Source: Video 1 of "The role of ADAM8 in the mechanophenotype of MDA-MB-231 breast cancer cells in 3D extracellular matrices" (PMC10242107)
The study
The authors compare human MDA-MB-231 breast cancer cells with ADAM8 (a membrane-anchored metalloproteinase) knocked down by shRNA and scrambled-shRNA control cells. They measure invasion into dense 3D collagen I gels and displacement of fibres around single cells, with or without inhibitors or added matrix proteins.

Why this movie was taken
It is one of four example recordings (SV1-SV4) from the fibre displacement assay. Cells were seeded on the gel 24 h before live confocal imaging at 37°C. Red is Vybrant DiD, a dye staining the cell membrane; grey is transmitted light, showing the unlabelled collagen matrix. Single panel, 25 frames. The original data are 3D stacks over time; how this 2D view was made is not stated. Scale bar 20 µm. The frame interval is not given, and the file has no descriptive caption, so whether the cell is control or knockdown, and any treatment or added protein, is unknown.

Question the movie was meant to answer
What do the cell and the surrounding matrix do over time, and does the matrix move, where and when relative to the cell?

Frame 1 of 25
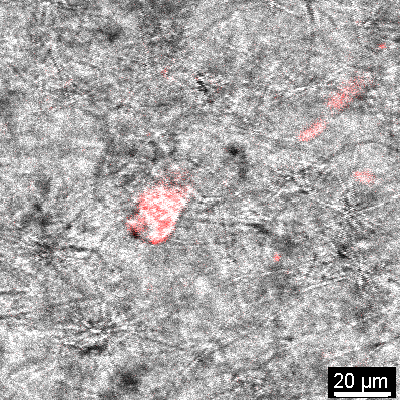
A single MDA-MB-231 breast cancer cell is held in a dense mesh of collagen I, about a day after seeding on the gel. Cells of this line usually invade by gripping fibres through integrins and pulling with actomyosin, while also squeezing their body and stiff nucleus through pores that are often narrower than they are. Proteases can widen those gaps. ADAM8, a membrane-anchored metalloproteinase, could alter both adhesion and matrix remodelling, so the assay reads out mechanics: fibres drawn inward would indicate pulling, fibres shoved outward would indicate pushing. Whether this cell still has ADAM8 is unknown.

At the start, the cell is compact rather than spindle-shaped, roughly 20 by 27 µm, with DiD through much of its outline, probably from internalised membrane as well as the surface. A small lobe sticks out beside its blunter, sharply bounded end, and could be a bleb or a short protrusion. The opposite end fades out, probably because it leaves the focal plane. Fine collagen fibres run past its flank, but one frame cannot show whether they are under tension. The elongated DiD-stained pieces nearby are probably parts of another cell crossing this plane, and the smaller specks may be membrane fragments.

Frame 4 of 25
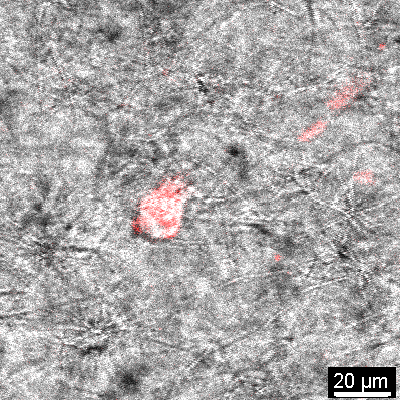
The cell is drawing in its blunt end and side lobe, probably by contraction of its actomyosin cortex. Across these frames the lobe shrinks from a distinct bulge to a small remnant close against the body, and the blunt end pulls back by about 2 µm and flattens. Shrinkage over several frames fits retraction of a bleb or short protrusion, although without an actin marker or a frame interval the two cannot be told apart.

Meanwhile the opposite end changes from a diffuse haze to a narrower, more densely DiD-stained taper. Cell contents may be shifting that way, or that end may be tilting into the focal plane; its tip does not clearly advance, so this is not yet migration.

The more distant fibres, the darker matrix landmarks and the neighbouring DiD-stained pieces hold their positions, so the cell is reshaping rather than drifting with the gel. The bright fibre at the flank is an exception: it shifts about half a micrometre away from the cell while fibres further out stay still. A thin process too faint in DiD to see may be pushing it, or only its refractile contact with the cell is changing. Dark material hugging the retracting end partly follows it, but this may be the cell's own edge shadow, so no inward pull is established.

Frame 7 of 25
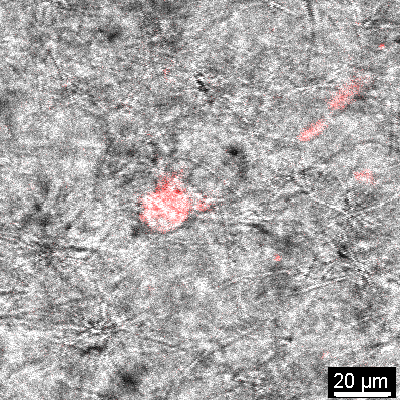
The cell is becoming multipolar: it finishes withdrawing one protrusion while testing the matrix in other directions. The side lobe at the blunt end merges into the body by the latest frame, and that end pulls back about another 2 µm, leaving a dark patch that may be a pocket in the collagen. On the opposite side, the taper thins, almost disappears, then re-forms, so it now looks like a fluctuating protrusion rather than the steady shift of contents I suggested earlier.

Most striking, a DiD-stained knob extends several micrometres from the flank, along the bright fibres there. It is probably a new protrusion using those fibres as a track or a pore between them. Actin polymerisation or a pressure-driven bleb could produce it, and part of it may simply have entered the focal plane.

Those fibres and more distant landmarks show no clear displacement, so this probing has not yet pulled or pushed the collagen measurably.

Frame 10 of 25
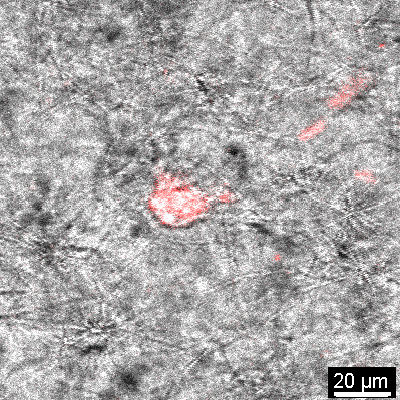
The cell has turned from probing to moving: it now has a front and a rear, and its body shifts about 4-5 µm toward the flank protrusion. The protrusion leads, its tip advancing roughly 9 µm. The body bulges in behind it, while the opposite margin follows most quickly at the end. This order fits protrusion followed by contraction of the rear, probably by actomyosin, and makes a mere change of focus less likely. The dark patch beside the blunt end stays put as the cell pulls away, so the cell is moving relative to the matrix.

A narrow neck now joins the knobbed tip to the body, perhaps where collagen confines it, while the other taper persists as a broad corner.

More distant fibres and matrix landmarks hold position. Some bright streaks I took for fibres at the knob advance with it, so they may be its refractile edge; they are not firm evidence of a track or of pushed collagen.

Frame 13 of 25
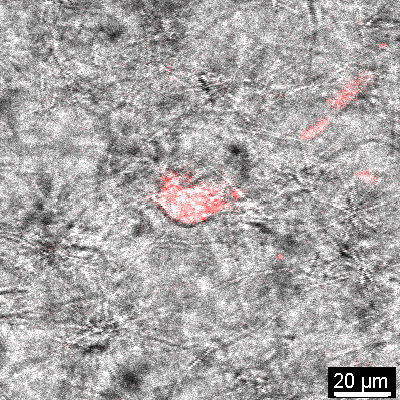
The cell body is now catching up with its leading protrusion. The neck shortens and almost disappears as the body's front edge advances roughly 6 µm, gradually at first and most clearly by the latest frame, while the knobbed tip gains only 1-2 µm. The rear follows by about 2 µm, so the cell elongates along its direction of travel. Actomyosin contraction probably drives cytoplasm forward, perhaps with the unlabelled nucleus. Because the body fills in so readily, the neck was not a lasting barrier, which weakens my idea of collagen confinement there; a change in focal height could also contribute.

The older taper reaches out briefly as a thin extension, then shortens to a dense corner, so this side keeps probing even as one front dominates.

Matrix landmarks and neighbouring DiD-stained pieces shift together by about half a micrometre, which suggests drift of the gel or stage. Bright streaks beside the front persist without clear inward or outward displacement. The cell therefore translocates without detectable local pulling or pushing, although smaller or out-of-plane movements could be missed.

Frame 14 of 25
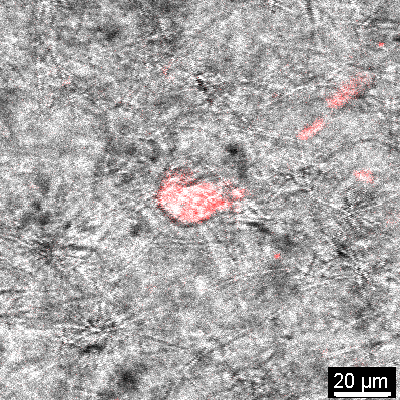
The cell is tidying up its rear: it draws in the side processes there and rounds into a smooth trailing edge, while the knobbed front keeps creeping forward. The thin spike at the rear disappears, and the older taper, a ragged corner one frame ago, rounds into a lobe. DiD over the taper drops by roughly a third but does not vanish, so membrane is still present there. This abrupt change fits loss of weak adhesions followed by cortical actomyosin contraction, which would favour a single front; a slight focal shift could sharpen the outline too.

Relative to the matrix, the tip gains about 2 µm and the main rear margin follows by roughly 1 µm, so the cell advances with little further stretching.

The collagen landmarks and neighbouring DiD-stained pieces all slide together about 1 µm opposite to the cell's advance, reversing the shared shift seen just before. Such back-and-forth movement of the whole field points to stage or gel jitter, not cell traction. Fibres by the front and matrix behind the rear move no more than this, so even rear retraction leaves no detectable local pull or recoil.

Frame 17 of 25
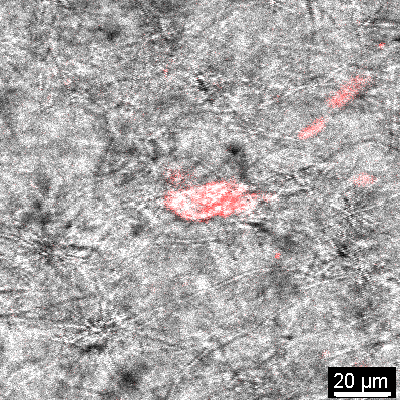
The cell repeats its crawling cycle, reaching forward, filling the protrusion with body and then reaching again. The tip first gains 2-3 µm, the body then broadens into the old knob, and by the latest frame a new thin, pointed process leads, putting the tip roughly 8 µm ahead. The body's front gains about 3-5 µm but the rear only 2-3 µm, so the cell becomes longer. The slimmer process fits actin-driven extension along fibres or through a pore better than a rounded bleb, though no actin marker confirms this.

The remainder of the older taper stays in place as a faint DiD patch that progressively separates from the advancing body. It may be a rear process still joined outside this plane, or membrane left behind.

Most collagen landmarks, including the dark streak beside the front, show no clear displacement. The fibres alongside the tip of the new process are the exception: as it appears, they shift about a quarter of a micrometre back toward the cell, just above the scatter elsewhere. This is the first hint that the front grips collagen and pulls it inward, probably through integrin adhesions under actomyosin tension, although tilting of the fibres could contribute.

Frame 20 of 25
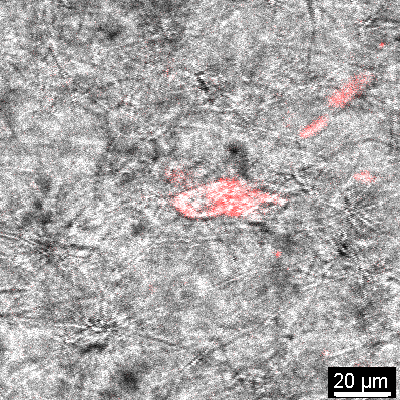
The cell is consolidating its slim leading process into a broader front, pulling on the collagen ahead and bringing its rear along, so it lengthens only slightly. The tip creeps forward by about 3-4 µm and its base widens until the spike becomes a wedge continuous with the body. A fainter lobe also fills in beside it, probably a second protrusion spreading into adjacent pores. The rear advances about 2 µm, mostly in the last step, which fits intermittent release of rear adhesions under actomyosin tension.

Fibres alongside the process are now drawn about 0.4 µm toward the cell, and collagen up to about 30 µm ahead follows by 0.15-0.2 µm, while matrix behind the rear does not move. This gradient, confined to the front, makes traction transmitted along the fibre network more likely than gel drift. Just outside the broadening shoulder, matrix shifts outward by up to 0.3 µm, perhaps pushed aside, although the cell's refractile edge makes that reading weaker.

DiD is sparse inside the trailing half and denser ahead. The pale area could be the nucleus, which DiD should largely spare, riding behind the front, but there is no nuclear marker. The older taper's DiD patch stays fixed as the body moves on, somewhat favouring left-behind membrane over a rear process still being withdrawn.

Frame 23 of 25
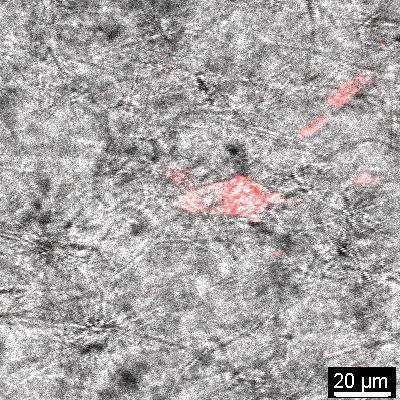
The cell is now hauling its bulk and rear forward, with its strongest pull so far on the collagen ahead, while its front divides its effort between several protrusions. Its slim leading process reaches about 3 µm further, then thins, pinches near its base and partly fades back, keeping only a small net gain. Meanwhile the lobe beside it condenses into a DiD-dense point against the dark matrix streak, and the opposite shoulder sharpens and moves forward, giving the front half an angular outline. Such corners suggest membrane held at discrete adhesions under actomyosin tension, although a slight focal change could contribute.

Fibres beside the process are now displaced about 0.5 µm toward the cell, and those ahead of its tip about 0.3 µm, converging on it. Some of this grip is therefore held even while the process thins.

The formerly rounded rear narrows into a taper and advances about 3 µm, mostly at the end, consistent with contents being squeezed forward. The pale area inside moves forward too, but now spans only about 5 µm, so I am less confident that it is the nucleus; it could be a vacuole.

The older taper's DiD patch, the streak at the new point and collagen behind the rear stay put apart from shared drift, so the measurable traction is at the leading process.

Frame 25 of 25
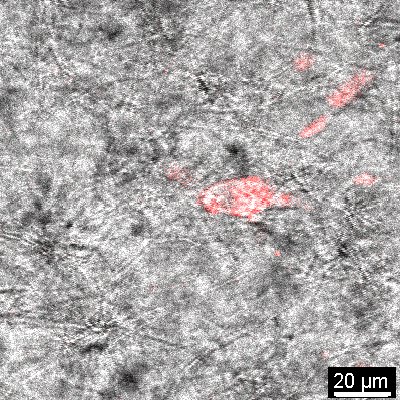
The cell is snapping its rear forward, paying back the length it built up while its front reached ahead. The tapered tail advances 3-4 µm in each step, some 7 µm in all and its fastest pull so far, while the dense front gains only 1-2 µm. The body therefore shortens and the rear rounds up, with DiD concentrating there, perhaps as slack membrane folds. This fits release of rear adhesions followed by actomyosin contraction. The DiD-dense point at the matrix streak flattens, so that contact was probably short-lived. Ahead, a faint thread now extends beyond the leading process, probably a new thin protrusion or one entering focus.

As the tail comes forward, the collagen relaxes at the front: fibres beside the leading process spring back nearly all of their half-micrometre displacement, and those further ahead recover only partly. A cell stretched between front and rear grips would unload its front this way once the rear lets go. Local release of the front adhesions is an alternative, and the absence of a matching recoil behind the rear leaves the choice open. In bladder cancer cells, collagen is likewise pulled as anchored protrusions contract, although there the recoil was seen at the detaching rear [PMC9098560].

The older taper's patch stays put as the tail passes it, further supporting left-behind membrane. A DiD patch appearing near the neighbouring pieces probably belongs to another cell. A dark line beside the leading process could be its refractile edge. This weak, reversible pull alone cannot reveal the cell's ADAM8 status.

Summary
A single MDA-MB-231 cell crawls through dense collagen by repeating a cycle: protrude, fill the protrusion with body, release the rear. Actin-driven protrusion, integrin adhesion and actomyosin contraction probably power this, but none is labelled. In frames 1-7 the compact cell withdraws a side lobe, fluctuates at an older taper and extends a knob from its flank. By frame 10 that knob is the front. The body fills in behind it by frame 13, and the trailing edge smooths in frame 14. From frames 17-20 a slimmer process leads, the cell lengthens to roughly 40 µm and collagen ahead begins to move toward it. Competing corners form by frame 23, then the rear jumps about 7 µm in frames 23-25, the cell shortens and the displaced collagen largely relaxes beside the front. Overall the body's centre travels about 29 µm, roughly one starting cell length. The lack of a frame interval prevents any speed estimate.

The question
The movie answers this. The cell clearly polarises and migrates: compare frames 1, 7, 14, 20 and 25. Most of the matrix stays in place, but once shared drift is removed the collagen at the front moves toward the cell. Beside the slim process it starts to move as the process appears in frame 17, reaches about 0.5 µm by frames 22-23 and returns almost to its starting place by frame 25. Collagen up to about 30 µm ahead follows by 0.2-0.3 µm and recovers only partly. Comparable pulling is not detected before frame 16 or behind the rear. Outward shifts of 0.3-0.5 µm at the flank (frames 1-4) and at the shoulder (frames 19-25) may be pushing, but lie close to refractile cell edges. The pull is weak: in another example recording (SV4), fibres near the ends of the cell move about 1 µm or more. The conditions of both cells are unknown, so this says nothing about ADAM8, and out-of-plane movement is invisible.

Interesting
First, the front pulls on the collagen while the cell is stretched, and lets go as the rear snaps forward (frames 17-25). The front and rear may work as opposing grips, so that releasing one unloads the other. Confidence in the pull is moderate to high, since it is local, directed at the tip and larger than the scatter elsewhere; confidence in the mechanism is low, because no recoil is seen behind the rear and fibres could tilt in depth. Embedded beads imaged in 3D with labelled paxillin and myosin, plus blebbistatin, would test it.

Second, a DiD patch stays where the older taper was while the body leaves, without visibly fading (frames 14-25). The cell may have shed membrane, as migrating cells do in retraction fibres or migrasomes. Confidence is moderate, because a thin out-of-plane link could persist. Full 3D stacks and a tetraspanin marker would test it.

Third, most of the body-length journey (before frame 16) leaves the collagen ahead unmoved, and traction appears only with the slim process. The early knob may have used an existing pore or low adhesion, or proteolysis may have opened its path. Confidence is low, from one cell. A cleaved-collagen antibody and MMP inhibitor would test proteolysis, and known control and knockdown cells, scored for pull per protrusion, would test ADAM8.

